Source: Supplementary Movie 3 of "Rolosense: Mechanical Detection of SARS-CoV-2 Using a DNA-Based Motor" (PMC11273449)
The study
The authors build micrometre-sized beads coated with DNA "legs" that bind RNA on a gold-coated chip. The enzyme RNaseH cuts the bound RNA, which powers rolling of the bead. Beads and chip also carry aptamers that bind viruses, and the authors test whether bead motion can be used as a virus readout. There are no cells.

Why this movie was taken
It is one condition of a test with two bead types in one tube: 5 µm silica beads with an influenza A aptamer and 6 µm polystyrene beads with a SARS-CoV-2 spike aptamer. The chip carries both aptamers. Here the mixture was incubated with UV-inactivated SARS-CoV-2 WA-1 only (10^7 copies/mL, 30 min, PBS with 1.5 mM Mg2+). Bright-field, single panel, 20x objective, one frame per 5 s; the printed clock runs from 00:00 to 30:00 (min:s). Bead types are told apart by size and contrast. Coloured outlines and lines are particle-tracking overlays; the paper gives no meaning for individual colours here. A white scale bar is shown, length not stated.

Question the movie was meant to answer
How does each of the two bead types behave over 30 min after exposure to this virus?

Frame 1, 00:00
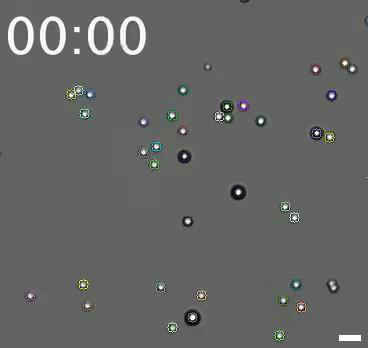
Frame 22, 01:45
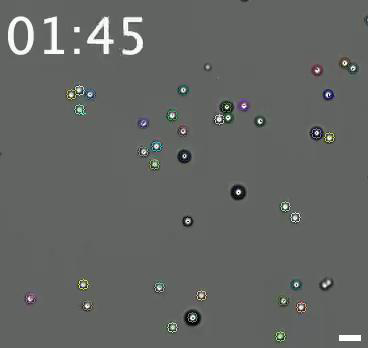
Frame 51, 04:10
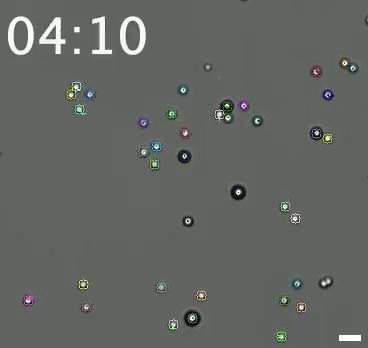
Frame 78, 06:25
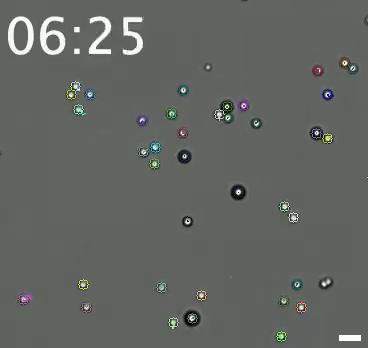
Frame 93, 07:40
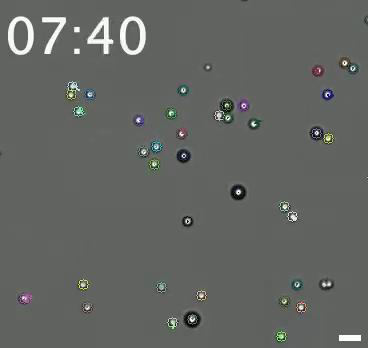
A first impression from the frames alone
The bead pair turns by about half a revolution, with net rotation in one sense and one brief reversal. The pair axis goes from steep, through horizontal, to tilted, to nearly upright by 10:15, then past upright by about 22:25, close to its starting tilt but probably end-for-end. The successive changes add up counterclockwise, except for a small swing back at 07:30-07:40 that is undone by 08:25. My note said there was no fixed sense of rotation, but the net turn is one-handed. The first turn brings a large shift of the pair, whereas the 09:40-10:15 turns bring little, so the pivot may move from one bead to the middle. Other work on rolling DNA motors reports that paired particles tend to run straight, which makes pivoting notable. A possible cause is an arc-shaped burnt bridge: the swept RNA is gone, so the pair keeps turning the same way. One bead held by sticking or virus would give the first pivot.

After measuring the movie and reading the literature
A two-bead motor rolled, then pivoted, then jittered
One doublet of DNA-coated beads ended the half-hour turned end for end, but more than half of that turn came in the first two minutes while it rolled along, after which it swung back and forth about one nearly fixed lobe with no demonstrable preferred direction.

What cannot be tested comes first: there is no RNA channel, no enzyme-free control and no bead height, so the cause of the turning is not settled here.

The half-turn is real, but it is 1 of 13 pairs tracked. I fitted both lobes in every frame. The axis went from 112 to 296 degrees, a net 184 counterclockwise, and no step exceeded 22 degrees, so the lobes were not swapped. Reference beads ended within 0.6 pixel, and a touching pair in the same field stayed within 11 degrees.

The way it turned differs from the first reader's account. 107 degrees came in the first 1:45 while both lobes travelled about 3.5 micrometres, so neither was held. Afterwards lobe A barely moved (0.35 micrometre spread) while lobe B swung round it (1.4). The one-lobe pivot is thus late, not first, although two small swings fit a point between the lobes.

There were six backward swings of 12 to 30 degrees, some in overlay-covered frames, not one reversal. A random-sign test gives p 0.02 to 0.23 for the whole movie and 0.09 to 0.46 after 1:45. One-way turning is therefore not established, although the late phase still nets 77 degrees counterclockwise.

The lobes are only 2.4 micrometres apart at the printed scale, yet the object is as wide as a single small bead, and its spacing varies by 2 percent. It is probably a fused doublet, or a tilted pair standing on one bead; this is inference.

Elsewhere, 5 other tracked pairs turned by 27 to 71 degrees net, none by a half-turn. Two of them, in the no-virus Movie 1, pivot about one lobe; one went 171 degrees one way and 144 back. Virus is thus not needed for a pivot. All six net turns are counterclockwise, but a seventh pair, viewed only, ends clockwise, and 6 of 7 hand-picked pairs is not evidence of handedness. The only tracked pair in the both-virus movie hardly turns.

The source passages and Figure 4 do not describe doublets; supplementary figure pages were not opened one by one. The nearest opened paper shows the same class of motor U-turning and stalling where fuel is low; elongated influenza C particles turn on a reduced contact. What is left is a small addition: some doublets keep swinging after they stop travelling. A survey of many doublets on fluorescent RNA, with and without enzyme, would test cause and handedness.

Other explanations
1) Arc-shaped burnt bridge forcing one-way turning: for, net +184 deg, whole-movie p down to 0.02, 6 of 7 turning pairs CCW; against, six backward swings, re-entry into swept angles, p 0.09-0.46 after 1:45. The decisive test (RNA channel) cannot be run. About 10%.
2) Virus or sticking makes the FIRST pivot: against, both lobes travelled about 3.5 um. Under 5%. Virus contributing to the later anchor: about 25%, untested.
3) Passive rotational wobble of a tethered doublet: for, reversals and no significant late bias; against, long angular holds. About 25% for the late phase, overlapping the best explanation; no enzyme-free control movie exists to separate them.
4) Tracking, overlay or drift artefact: excluded for the net turn by small steps, clean end frames and stable references; possible for individual small swings. Under 3% for the net turn.

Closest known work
Nearest opened: PMC11823613 (passages), same class of DNA motor: U-turns, rolling back over tracks, stalling in local fuel minima, and clockwise or counterclockwise travel round patterns. Same: reversals and stalling without set handedness. Differs: single beads on light-patterned RNA.
PMC5752937 (passages): filamentous influenza C particles run straight and turn by standing up on a reduced contact. Same: elongated burnt-bridge particle turning on part of itself. Differs: virus, nanoscale, other chemistry.
PMC11273449 (source, passages and Figure 4): same beads, no doublets found.
Left as new: only the description of doublets that stall in position while still swinging about one lobe (3 of 13 pairs). The paired-motor straight-running paper was sought but not reached; that comparison is memory only.

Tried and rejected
Lobe identity by brightness: brightness follows image position. Two flat touching 5 um beads: spacing too small. Movie 1 pair b and Movie 2 pairs 2 and 3 as rigid dimers: spacing changes. Movie 2 pair 4 swung 31 deg with net -1, which is against common net turning. My first draft said all turning pairs were net CCW; a check shows one ending clockwise, so that is withdrawn. Literature search found no DNA-motor dimer paper in the open collection.

